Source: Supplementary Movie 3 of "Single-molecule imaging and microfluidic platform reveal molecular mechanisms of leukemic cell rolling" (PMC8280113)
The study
The authors perfuse human leukemic progenitor cells (KG1a line) through a microfluidic chamber coated with recombinant human E-selectin, the adhesion molecule on which such cells roll along vessel walls. They film fluorescently labelled selectin ligands on the cells. Rolling cells can carry thin membrane extensions: tethers, attached to the surface behind the cell, and slings, extending forward of it.

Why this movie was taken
It is part of the description of how these extensions behave over time. Live, untreated KG1a cells are immunolabelled for CD44, an E-selectin ligand, with an Alexa-Fluor-647-conjugated antibody (clone 515); CD44 signal also outlines the cell membrane. Single-panel wide-field epi-fluorescence, shown in a black-blue-white display that appears to represent intensity (the colour scale is not stated). Shear stress is 8 dyne/cm2 (0.8 Pa). Exposure is 30 ms per frame; frame interval and flow direction are not stated and no clock is printed. Scale bar 20 µm.

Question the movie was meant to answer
What happens over time to the shape, length and position of the thin membrane extensions of a cell on E-selectin under this flow?

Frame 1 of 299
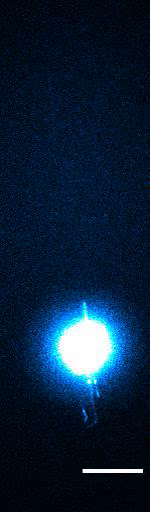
A single KG1a leukemic progenitor cell is engaging an E-selectin-coated floor while flow at 8 dyne/cm² pushes it along. In rolling generally, selectin bonds form at the cell's leading side and break at its rear. Ligands on microvilli are the first to reach the floor; PSGL-1 is enriched there, whereas CD44 is spread more evenly over the membrane (PMC13276846). A bond that outlasts the pull can draw the membrane out into a thin tether, as membrane separates from the underlying actin cortex. Tethers share the load and slow the cell. In neutrophils, tethers that detach at the rear can swing forward and become slings, laying down adhesive membrane ahead of the cell (PMC4928115). The movie asks how such extensions lengthen, move, merge or let go over time.

The cell already carries extensions at two opposite poles. A single short CD44-positive process, about 6 µm long, projects from one side, while several finer strands reach roughly 15–17 µm from the other, with bright spots near their bases and an apparent bend or join near their far ends. The spots may be CD44 clusters or folded membrane. The opposed arrangement suits tethers on one side and slings on the other, but flow direction is unstated, so one frame cannot tell which is which, or show where they are anchored. Saturated CD44 signal hides the body's surface and the extensions' roots.

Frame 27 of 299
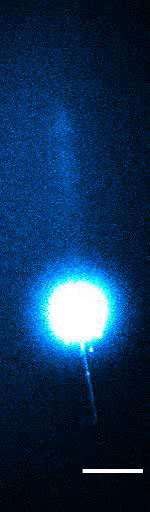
The cell loses its other rear attachments, is held by a single tether, and sends out a sling ahead. It advances about 12 µm while the far tip of its long CD44-positive strand stays fixed, so the multi-strand side is the rear and that tip is anchored to E-selectin; thin streaks of passing material, travelling rear to front, confirm the flow direction. The tether stretches from about 17 to 26 µm, probably as membrane flows into it from the body.

The cell creeps at first while several strands hold. The short neighbour then disappears, the other strand's bright spot recoils cellward, blurs and vanishes, and the cell makes its fastest advance before slowing again. This sequence fits bond failure passing load to the survivor. The bright bead on that tether stays put, then shifts about 2 µm cellward, suggesting a secondary anchor releasing, though sliding membrane could also explain it.

The short front process disappears into the advancing cell's glare, perhaps overrun. Just as the blurred rear strand vanishes, a diffuse strand with a brighter tip emerges at the front, stays joined to the cell and extends to roughly 55 µm, whereas passing material crosses the field in two or three frames. It is therefore an out-of-focus sling. Timing suggests the freed strand swung forward, but only about 15 µm of that strand was visible, so flow has probably drawn out more membrane.

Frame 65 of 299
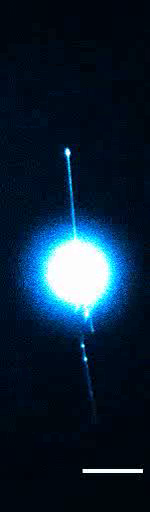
The sling is first drawn further out by the flow, then reeled back in. While still out of focus it extends from about 55 to just over 70 µm ahead of the cell. It sharpens as it settles toward the floor, and as it comes into focus its growth stops and reverses. The sling then shortens to about 30 µm: the cell advances, but most of the loss comes from the sling's tip travelling back toward the body, against the flow, by about 35 µm. Such a tip cannot be firmly anchored to E-selectin. Near the floor the flow is slower, so drag on the sling has probably fallen below the membrane tension pulling it in. The tip moves more slowly as the sling shortens, at first about 1.6 and later about 1 µm per frame, and it may be a bulb of gathered CD44-bearing membrane.

The rear tether keeps its far tip fixed and stretches to about 39 µm as the cell moves 13 µm. One bead stays put, probably a local attachment, while its neighbour slips cellward in two steps of about 2 µm, strengthening the case for stepwise bond release. Short new tethers emerge with fixed tips and later seem to merge, or some detach. The cell slows meanwhile, consistent with load sharing.

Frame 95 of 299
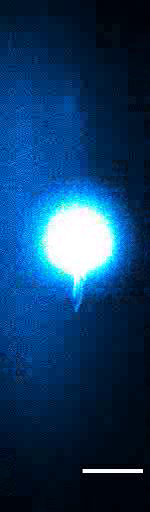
The cell reels in its first sling, loses the old long tether, and almost at once shows a second sling at its front. The first sling's bulb-like tip travels cellward at a near-constant rate, leaving about 7 µm outside the glare before it disappears there. This fits complete resorption of unanchored membrane. Because that rate is steady, the slowing noted earlier does not continue. Tension from the body's membrane reservoir probably drives it.

At the rear, the long tether stretches to about 45 µm with its far tip fixed. Its loose bead slides up to the stationary one, favouring gathered membrane. The bead near the cell then vanishes. The fused bead next blurs and moves about 8 µm cellward in three frames, while the far tip slips about 6 µm; in the following frame the strand is gone from a dark background, and one frame later a diffuse strand projects from the front and lengthens. This order fits serial anchor failure, lift-off from the floor and a swing forward into a sling, although the passage past the cell is not seen. In rolling neutrophils the conversion takes under 100 ms (PMC4928115). A passing cell's haze arrives only afterwards.

Short tethers converging on one fixed point lengthen to about 12 µm. The cell roughly doubles its pace once the long tether is lost, from about 0.3 to 0.7 µm per frame, so that tether bore load, but the short set keeps the cell from breaking free.

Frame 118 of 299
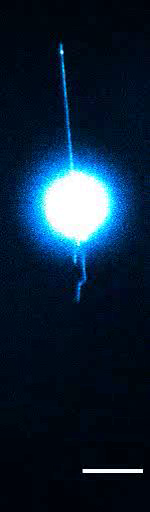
The cell's new sling is first drawn out and then starts to retract, and the rear load passes to one tether. The diffuse CD44-positive strand ahead extends to nearly 60 µm while out of focus, somewhat longer than the tether just lost, so extra membrane has probably been pulled out of the body. It then sharpens as it settles toward the floor and shortens from about 57 to 42 µm, repeating the first sling's reversal on coming into focus and strengthening the idea that drag falls near the floor. Its tip retreats about 12 µm against the flow, so it is not firmly anchored; because the tip gains on a nearby bead, distal membrane is probably gathering there.

At the rear, the short tethers' common end first slips about 2–3 µm cellward, leaving two separate, fixed tips. Both tethers stretch as the cell advances 12 µm. One develops a zigzag whose corner stays put, which points to intermediate anchors on E-selectin, since a taut strand would otherwise straighten. The straight neighbour finally slackens and bows sideways with its foot still in place, then loses its distal 11 µm within a frame, leaving a short remnant near the body; this fits tension lost by breakage or release partway along. The cell, which had quickened after losing the long tether, does not surge again, so the kinked tether probably holds the load.

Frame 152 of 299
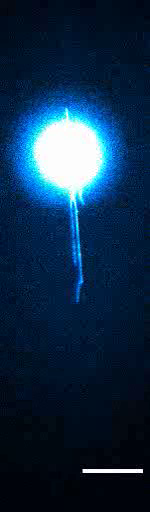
The cell again retracts its forward sling while rear tethers lengthen behind it. The sling falls from about 42 to 4 µm outside the glare: the body advances 17 µm and the sling's tip travels about 21 µm back toward it, against the flow, again showing that the tip is not firmly anchored. CD44-rich beads move cellward too. The distal one later falls behind the tip toward the body, so membrane does not simply gather at the end; tension-driven flow into the body is probable.

Both rear tethers keep fixed tips: the kinked one stretches from about 19 to 36 µm, its neighbour from about 7 to 24 µm. The neighbour's remnant was therefore caught on a second anchor when its distal part let go. The kink shifts about 1 µm sideways and opens, then holds, fitting a small slip between anchors.

The cell speeds up, then slows after a new short tether emerges, consistent with load sharing.

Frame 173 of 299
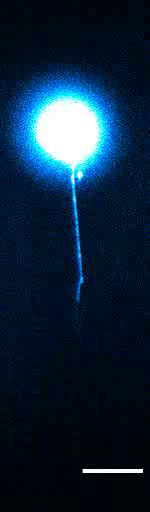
The cell has shed load from two rear tethers, leaving the kinked one as its only clear long attachment. That tether stretches from about 37 to 45 µm as the body advances 8 µm; its far tip and kink stay put, so both anchors to E-selectin are probably holding.

The short tether recoils about 3 µm, pauses, then jumps another 5 µm or so to a bead beside the body, again fitting stepwise bond release. The cell, which had been slowing, roughly doubles its speed around that jump.

The long neighbour keeps its tip fixed for most of the interval while its root joins the kinked tether. Their junction first stays in place as the cell moves on, then shifts away from the body, suggesting two membrane tubes coalescing. The neighbour then vanishes abruptly, probably after its tip detached and its membrane was pulled into the shared strand, although the recoil is not seen.

In front, the sling's last stub disappears into the glare, consistent with complete resorption, though overrun is possible.

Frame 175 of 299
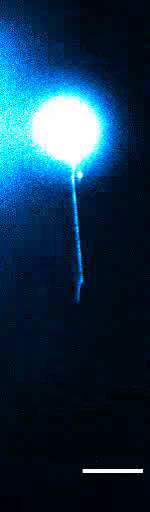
A second CD44-labelled cell sweeps past beside the tethered one, while the tethered cell and its anchors do not measurably change. The passing cell's glare first lies alongside the rear tether and then, one frame later, beside and ahead of the body. If both glows come from one cell, it covers roughly 50 µm in a frame, about a hundred times the tethered cell's recent pace of about 0.4 µm per frame. It is therefore probably carried freely in the stream or bound only fleetingly to E-selectin. Its rear-to-front travel supports the flow direction inferred from the tethers, and makes a passing cell more plausible as the source of the earlier haze.

The kinked tether keeps its tip, corner and length of about 45 µm, and the bead beside the body stays put. Any flow disturbance from the neighbour was thus too weak or brief to release these attachments visibly.

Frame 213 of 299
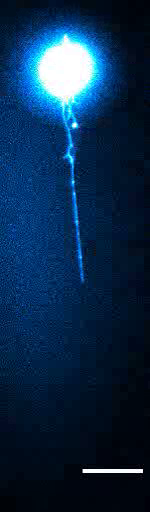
The cell reroutes its load through new anchors near its body while the old tether loses its far end. Short tethers emerge at the rear, and their tips stay fixed. The bead, linked by then to the long tether, moves cellward in hops of roughly 8, 6 and 2 µm with pauses between, again suggesting serial bond release. As it makes the second hop, the long tether's root switches onto a short tether's fixed tip, leaving a stationary zigzag. This supports coalescence of membrane tubes around E-selectin anchors.

The cell advances about 20 µm, including an 8 µm surge just after that switch, then slows. Load probably shifted to extensible membrane before new bonds took up the pull.

Beyond the old kink, the distal 6–7 µm retracts, yet the kink stays put and now ends a 60 µm tether: strong evidence that it is an anchor. A short front process also appears, perhaps a nascent sling or one uncovered by dimming glare.

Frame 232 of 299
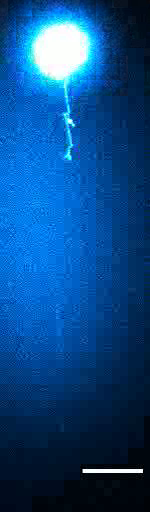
The cell loses the old long tether and rolls on held by a short, zigzag set of anchors. The long tether's end first slips about 4 µm cellward, then retracts about 26 µm within three frames, as expected when the last E-selectin anchor fails and stretched membrane recoils. The freed strand pulls clear of the zigzag and runs separately along the cell's flank, so the junction I read as tube coalescence was at least partly reversible, perhaps only crossing or adhering strands. The strand then vanishes, perhaps lifting out of focus with the flow; no new sling is yet clear.

The zigzag's far tip stays fixed while its distance from the body grows from about 19 to 26 µm. The cell barely moves at first, then speeds up several-fold after the strand separates, consistent with lost load sharing. The bead shifts 1–2 µm inward as its strand joins the zigzag, leaving one visible stem at the body.

The front process disappears into the glare, its fate unresolved.

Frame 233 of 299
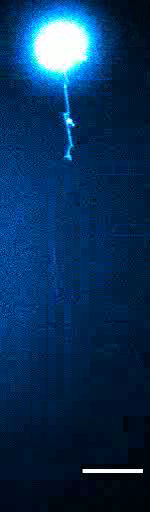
The cell keeps rolling forward while its zigzag tether pays out. The body advances roughly 1.5 µm in this single frame, still well above the pace of about 0.4 µm per frame when the long tether helped hold it, so the load has probably not yet been taken up by new bonds. The zigzag's far tip, its bend and the bead partway along it all stay put, and only the stem between bead and body visibly lengthens. That suggests the bead region is now a local E-selectin anchor, with fresh membrane probably drawn from the cell body rather than by stretching the distal part.

The broad haze behind the cell dims sharply within one frame, as expected if an out-of-focus labelled cell is passing above or beside the field, though its source is not seen. The darker background reveals no clear strand beyond the zigzag, supporting real loss of the old tether from the floor. No new sling is discernible.

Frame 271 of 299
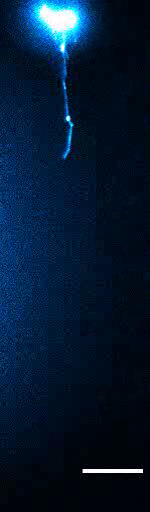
The cell puts on the brake again: its rear tether lengthens quickly at first, then slowly as new short attachments form. The visible strand grows from about 29 to 41 µm, though some of that may be root uncovered as the body's glare shrinks at the field edge. More than half the gain comes within six frames, at over 1 µm per frame; the cell then slows to a few tenths. Short processes appear beside the root during the slow phase and stay nearly in place, suggesting fresh E-selectin bonds sharing load. By the end the side process has mostly faded.

The large bead moves less than 1 µm early, then holds, and a fainter spot on the stem also stays nearly fixed. New membrane therefore probably enters from the body side.

The tether's forked foot persists, then simplifies late as its end shifts sideways by about 1 µm, probably one of several terminal contacts releasing while another holds. No sling is discernible, but the space ahead is leaving view.

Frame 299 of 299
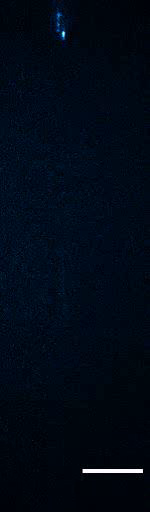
The cell rolls out of view as its last visible long tether fails from the far end inward. The anchors first hold steady. The tip then slips about 5 µm cellward and the large bead about 7 µm, while the corner spot between them stays put. The 6 µm of strand beyond the corner next disappears in one frame, leaving the corner as the new end for three frames, while the bead jumps several micrometres further and blurs, as if lifting off the floor. The corner is thus the likelier E-selectin anchor; the bead I called a local anchor either let go or was gathered membrane beside it. The remaining strand, some 25–30 µm, then disappears within two frames, much as the first long tether lifted at its bead before it was lost. A passing cell's haze coincides with this final step, but the strand is still absent once the background darkens, so the loss is real and fits anchor failure.

The bead near the root, previously almost fixed, creeps about 4 µm cellward as its short trailing tail is drawn in or lost. A dim, beaded strand remains visible ahead of it, probably membrane still linked to the departing body. Whether the cell surged, found new bonds or formed another sling cannot be seen.

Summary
A KG1a cell rolls on E-selectin by making, loading and losing thin CD44-positive membrane tethers. Known selectin bonds form at the front and break at the rear; bonds that outlast the pull draw out tethers that share load. Frame interval is unstated, so times are frames; streaks of passing material join almost end to end between frames, so frames are probably nearly back to back, about 30 ms at the stated exposure. Rolling would then average roughly 14 µm/s.

The cell starts with several rear strands (frame 1) and is soon held by one (27), which stretches from about 17 to 45 µm before it is lost (93). As another rear strand vanishes (19–20), a forward sling emerges, extends to just over 70 µm (35) and is reeled in (by 85). A second sling appears one frame after the long tether's loss (94), extends to nearly 60 µm and shortens to nothing visible (by 173). A kinked tether then carries the cell, reaching about 45 µm (173) and 60 µm (213), before recoiling (by 232). A zigzag tether replaces it, lengthens to about 41 µm as rolling slows (271), and fails as the cell leaves view (299). Probably, membrane drawn from the body feeds this stretching, and new anchors restore the brake.

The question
The movie answers this largely. Rear tethers usually keep their tips fixed while they lengthen as the body advances (27–65, 118–173, 233–271); they kink at fixed points, join or cross neighbours, slip in steps, then retract or lift off and vanish (88–93, 213–232, 281–291). Slings extend with the flow while out of focus, then, once in focus near the floor, shorten as their tips travel toward the body against the flow, until gone (20–85, 94–173). Conversion of a tether into a sling is strongly suggested: the long tether lifts out of focus, is gone at 93, and a strand projects ahead at 94. The passage past the cell is not seen here, but a companion movie at 6 dyne/cm² shows a rear tether sweeping round the cell to the front. No sling is seen to anchor. Saturated glare hides roots, and the cell's exit hides the end.

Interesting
1. Both slings stopped extending and began retracting as they came into focus (35–40, 107–110). Slower flow near the floor may let membrane tension win over drag and recycle unused sling membrane. I am confident of the reversal, less so of its cause. Test: track sling height and length together while varying shear, membrane tension and actin–membrane attachment.

2. Beads and tips moved cellward in hops with pauses (27–65, 173–213), and kinks stayed fixed. Tethers may hold through serial anchors that fail one by one. I am fairly confident of several anchors; some beads may be gathered membrane. Test: image the floor contacts by TIRF with labelled E-selectin, vary its density, and look for matching steps.

3. Strands shared a junction at a stationary point, yet one later ran free (213–232). Tethers may fuse reversibly, or merely stick or cross; I am unsure. Coalescence could let load pass between anchors, but whether it happens in rolling neutrophils is not known (PMC8230032). Test: super-resolution imaging of two membrane dyes, or photobleaching one strand to see whether membrane exchanges with the other.

